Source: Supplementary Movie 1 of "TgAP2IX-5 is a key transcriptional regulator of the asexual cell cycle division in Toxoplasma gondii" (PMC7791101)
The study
The authors tag the nuclear ApiAP2 protein TgAP2IX-5 with an auxin-inducible degron, so that adding auxin removes it and washing auxin out lets it return, and ask what it does in tachyzoites, the fast-growing asexual stage that lives inside host cells.

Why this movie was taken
It tests what parasites do when the protein is given back after a period without it. iKD TgAP2IX-5 tachyzoites grew in human foreskin fibroblasts (not labelled) for 7 h, then in 0.5 mM auxin for 16 h, before washout. The results text puts the start of filming 3 h after washout; the methods call it the washout baseline, so the exact offset is unsure. The single grey channel is TgIMC3-mCherry, expressed from a tubulin promoter, which marks the inner membrane complex, flattened vesicles under the parasite's plasma membrane. Z-stacks were acquired; one image every 13 min, 18 frames. No clock or scale bar is visible in the frames supplied.

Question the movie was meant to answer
After auxin is removed, does the inner membrane complex signal in these parasites change, and if so how, where and when?

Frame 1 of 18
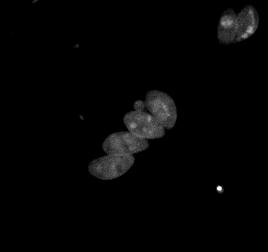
Toxoplasma tachyzoites multiply inside a vacuole in the host cell, normally by endodyogeny: two daughters assemble inside each mother around new inner membrane complex (IMC) scaffolds, then emerge and take over the mother's outer membrane. TgIMC3 belongs to the protein meshwork supporting the IMC. In other work it concentrates in growing daughter buds, so bright cups or rings inside a mother would report budding. The experiment asks whether parasites deprived of TgAP2IX-5 for 16 h change their IMC once it can return.

At this point the parasites look like mothers without well-formed daughters. The four in a row, probably sharing one vacuole, are broad ovals with weak TgIMC3-mCherry spread over the whole body, as expected if the mother's IMC shell is projected through depth. The two lower cells hold no distinct buds. The third carries a few compact foci, the uppermost a faint grainy streak, and the separate pair has brighter patches. These could be early scaffolds already forming, if filming began some hours after washout, or accumulated IMC3 that has not been built into buds; one frame cannot decide. The small sphere beside the row may be a residual body or cell fragment. Only growth of these foci into paired or more numerous cups would show that budding has begun.

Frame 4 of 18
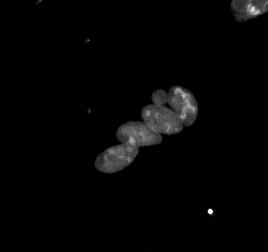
The uppermost parasite of the row is gathering TgIMC3 into internal structures, probably the first daughter scaffolds. Its grainy streak is weaker at 13 min, then becomes a beaded strand by 26 min and a brighter, branched band along much of the body by 39 min, while the mother's outline stays intact. Because a tubulin promoter drives IMC3-mCherry, this more likely reflects recruitment of IMC3 onto growing IMC than the IMC3 gene's own promoter switching on. A band this long and branched could be several small buds seen overlapping, but no separate cups are resolved, so their number is unknown.

The response is not synchronous. The third parasite's foci shift without steady growth, and the two lower ones show only faint internal texture and a brighter patch near their contact at 39 min, which needs to persist to count. The small sphere has enlarged, so it may be part of another parasite coming into view rather than a residual body.

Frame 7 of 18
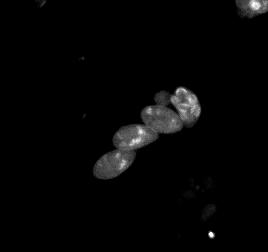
The uppermost parasite is now clearly building daughters, and more than two of them. Its branched band resolves into small rings by 52 min, at least four rings or cups by 65 min, and by 78 min longer, overlapping loops that fill most of the mother and make its surface lobed. Rings are probably cups seen end-on; their lengthening fits IMC scaffolds extending from their apical ends as TgIMC3 is added. Several buds forming at once in one mother depart from ordinary endodyogeny and resemble endopolygeny, which other coccidians use to bud many daughters inside a polyploid parent (PMC7289922). Probably nuclei kept multiplying while budding was blocked, so several sites could start together once TgAP2IX-5 returned, but nuclei are not labelled here.

The second-lowest parasite follows about 40 min behind: its patch near the contact persists and becomes a bright beaded band across the body by 78 min. The lowest gathers weaker clusters, while the third parasite's foci still come and go. The small sphere stays dim and bud-free beside the uppermost parasite; it could be a residual body, a fragment or a bud-free lobe of that mother.

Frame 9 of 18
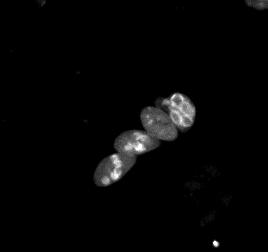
The uppermost parasite's daughters are enlarging into separate compartments. Loops crowded together at 78 min become distinct oval outlines by 91 min, and by 104 min at least five wider ovals with dim interiors nearly fill the mother. TgIMC3 thus lines each daughter's edge, and the dim interior is probably cytoplasm, nucleus and organelles being enclosed as the scaffold extends. A faint crescent at one end is probably maternal cytoplasm not yet packaged. A bright tip now projects toward the small sphere; it could be a daughter starting to emerge, or one tilted into view, so emergence is not established.

The two lower parasites have also committed to budding. In the lowest, clusters brighten sharply by 91 min and form a row of at least three clumps by 104 min, suggesting several buds assembling together. The second-lowest parasite's patches broaden but show no clear rings, so its lag may exceed 40 min. The third still has only small, shifting foci, so neighbours in one probable vacuole respond on separate schedules.

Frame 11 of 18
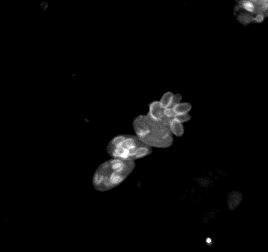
The uppermost parasite is releasing its daughters: still packed inside a rounded mother at 117 min, they splay outward as a rosette by 130 min. At least six separate TgIMC3 outlines surround a common centre, and the mother's contour is gone. Release may begin earlier at one place, because the bright tip beside the small sphere is, by 117 min, a TgIMC3-lined end capping half of it, and by 130 min a broad daughter lies there and the sphere is gone. The sphere was therefore probably a lobe of this mother. Most daughters still separate within one 13-min interval, little more than an hour after the first rings. In normal division the daughters take over the mother's plasma membrane while her IMC is dismantled or recycled, and they stay joined basally at a residual body, which probably explains the rosette. The small central ring could be that body or a daughter seen end-on.

The second-lowest parasite now holds several long loops, about where the uppermost was at 78 min, and has overtaken the lowest, whose clumps open into about three small cups. The third's patch has strengthened over two frames, with a fainter streak opposite, so it may be beginning to bud.

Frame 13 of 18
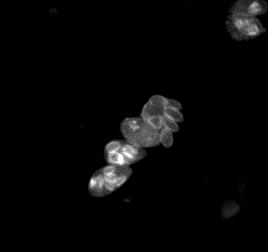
The separated daughters are settling into their new outlines while the neighbouring mothers carry on building theirs. At 156 min four slender daughters lie side by side, with a larger rounded compartment beside them that could be an oversized daughter, overlapping daughters or unpartitioned maternal material. Their TgIMC3 has dimmed by about a quarter since 130 min, while the budding neighbours stay bright and the third parasite's diffuse signal holds steady, so bleaching alone is unlikely. In other work IMC3 is strongly enriched in growing buds and partly released from the cytoskeleton as daughters mature (PMC5646244).

The second-lowest parasite's crowded loops widen into at least four ovals, with one end of the mother still bud-free, much like the uppermost at 104 min. The lowest's cups lengthen into several overlapping scaffolds, and neither has released daughters. The third forms two opposite streaks at 143 min, but only one site remains clear, as a small cluster, so its budding is still tentative. The separate pair, back in view after drifting almost out of the field, also contains bright clusters; in its lower parasite one is a curved, cup-like band, so budding probably extends beyond this row, though separate daughters cannot be counted.

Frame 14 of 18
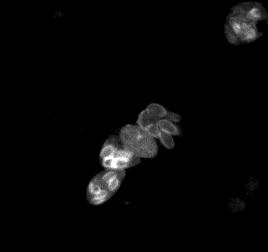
The second-lowest parasite is changing shape ahead of release. Its bright ovals remain packed together, but a dim, bud-free lobe that was absent at 156 min now bulges from the side facing the first-emerged group, well away from its older bud-free end. The lobe is about as dim as that older end, so both are probably maternal cytoplasm under a weak IMC shell, being displaced as the scaffolds fill the cell.

The lowest parasite's buds are becoming separate daughters: scaffolds that overlapped at 156 min now resolve into at least four TgIMC3-lined cups or ovals, grouped toward opposite ends of the mother with dimmer cytoplasm between them. Some of this clarity may come from the parasite turning, but open, dim interiors fit scaffolds lengthening around cell contents.

The third parasite's cluster has shrunk to one or two small foci, weakening the case that it has begun budding. It may not have met the conditions to start, perhaps because of its cell-cycle position or a slower return of TgAP2IX-5, neither of which is visible here.

In the emerged group, the large rounded compartment now shows a distinct oval beside a curved outline, favouring more than one daughter. The distant pair keeps its clusters without clear progress.

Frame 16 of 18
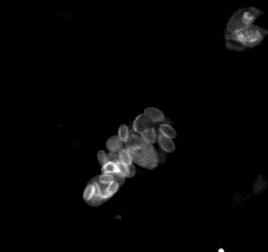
The second-lowest parasite is now releasing its daughters, in two steps. At 182 min one TgIMC3-lined oval with a bright edge has moved out into the new dim lobe, while four others are still packed together and the older bud-free end remains. By 195 min the mother's outline is gone and at least five slender daughters spread apart. Release is therefore staggered over 13-26 min, and completes roughly two hours after this mother's first bright band. The outermost daughters are already dimmer than the two still crowded together, consistent with TgIMC3 falling as daughters mature. A smooth sphere without a bright rim sits where the lobe lay beneath the first daughter, so it is probably leftover maternal material. Its signal matches that of the undivided third parasite, so it is not empty of reporter.

The lowest parasite's scaffolds have lengthened into at least four narrow ovals, still enclosed by the mother. The third gains a few weak foci at 182 min, but its streak at 195 min may belong to overlapping daughters, so its budding remains unproven. In the first-emerged group, the large compartment separates into two outlines, so it held more than one daughter; both are still broader than their slender siblings, so unequal partitioning remains possible.

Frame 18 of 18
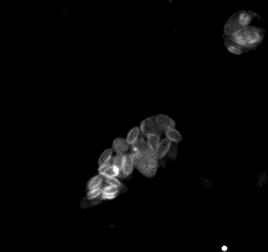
The lowest parasite is now releasing its daughters, the third mother in the row to do so. At 208 min longer TgIMC3 scaffolds fill most of the mother, and a lobe at its outer end has lost about two-thirds of the signal that end had at 195 min. This fits thinning or dismantling of the maternal IMC just before release, though a thinner lobe would look the same. By 221 min her contour is lost and at least five slender daughters lie side by side, still bright as expected of new IMC. The dim wedge beside them is probably maternal material left out of the daughters. This comes about two hours after its clusters brightened, similar to the second-lowest parasite, whose daughters have spread into longer ovals.

The third parasite remains a broad, undivided cell with only a small focus near its edge, so return of TgAP2IX-5 has not visibly triggered budding there. The smooth sphere still lacks a TgIMC3 rim, favouring leftover material over a daughter. In the distant pair, the lower parasite keeps its curved bands and loops with little change, and a small bright oval of about daughter size lies against it; it could be a released daughter or part of a deeper parasite.

Overall, TgIMC3 moves from diffuse mothers into multiple internal buds, then separate daughters, asynchronously. Resumed budding fits restored TgAP2IX-5, though the protein and an auxin-maintained control are not shown.

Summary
Tachyzoites divide by assembling daughters on new inner membrane complex scaffolds inside the mother; in ordinary endodyogeny there are two. Here, TgIMC3 begins mostly diffuse in broad, undivided parasites, with a few foci. In the uppermost of the row it gathers into a band by 39 min, at least four rings or cups by 65 min, and distinct ovals by 91-104 min. Between 117 and 130 min at least six daughters splay out as a rosette and the mother's outline disappears.

The two lower parasites follow the same course later, releasing at least five daughters each by 195 and 221 min; in the second-lowest one daughter is already apart at 182 min. From first clear band or clusters to emergence takes about 90 min in the first mother and about 2 h in the others. The third parasite never clearly buds. The distant pair holds bright clusters and loops without clear progress, but it is largely out of the field around 91-117 min. Probably nuclei kept multiplying while budding was blocked, so each mother could package several at once, as in endopolygeny, but nuclei are not labelled.

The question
Yes, the signal changes. TgIMC3 moves from a diffuse maternal pattern into several bright daughter scaffolds inside each responding mother, then outlines separate daughters. Projected signal roughly doubles in the uppermost mother by 104 min, against a rise of about one-eighth in the parasite that does not bud, so the reporter seems to accumulate in buds as well as move there. The first band is clear at 39 min of filming (frame 4), multiple rings or loops at 65-78 min (frames 6-7), and emergence at 130, 182-195 and 221 min (frames 11, 15-16 and 18). Three of four parasites in the row complete this.

The movie answers clearly how and where the signal changes, but timing after washout only partly, because the filming offset is uncertain and foci already exist in frame 1. It does not prove that returning TgAP2IX-5 is the cause: the protein and an auxin-maintained control are not shown. The cause is plausible, since TgAP2IX-5 controls the first steps of budding and the native IMC3 gene (PMC11723607); this reporter uses a tubulin promoter, so it reports scaffold assembly rather than that gene's activity.

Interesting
First, neighbours in one probable vacuole respond on separate schedules, and one fails to bud by 221 min. Budding may require a particular nuclear-cycle stage, or TgAP2IX-5 may return unevenly. The asynchrony is certain, its cause unknown. Imaging tagged TgAP2IX-5 with nuclear and centrosome markers, for longer, would separate these.

Second, each responding mother has a bud-free lobe next to its scaffolds before release. A daughter moves into it in the first two mothers; a smooth sphere remains beside the second mother's daughters and a dim wedge beside the lowest's. Some cytoplasm, perhaps with nuclei, may be left unpackaged when many daughters form together. I am moderately sure this is leftover material, but not of its contents. DNA, plasma membrane and organelle markers would test this.

Third, the first mother's daughters lose nearly half their brightness between 130 and 221 min, while the undivided neighbour's diffuse signal is steady, although a tubulin promoter drives the reporter. In other work IMC3 is partly released from the cytoskeleton as daughters mature (PMC5646244), which could explain this. The dimming is fairly secure, but focus and overlap contribute. Photoconvertible TgIMC3 with summed three-dimensional intensity would distinguish turnover from spreading.

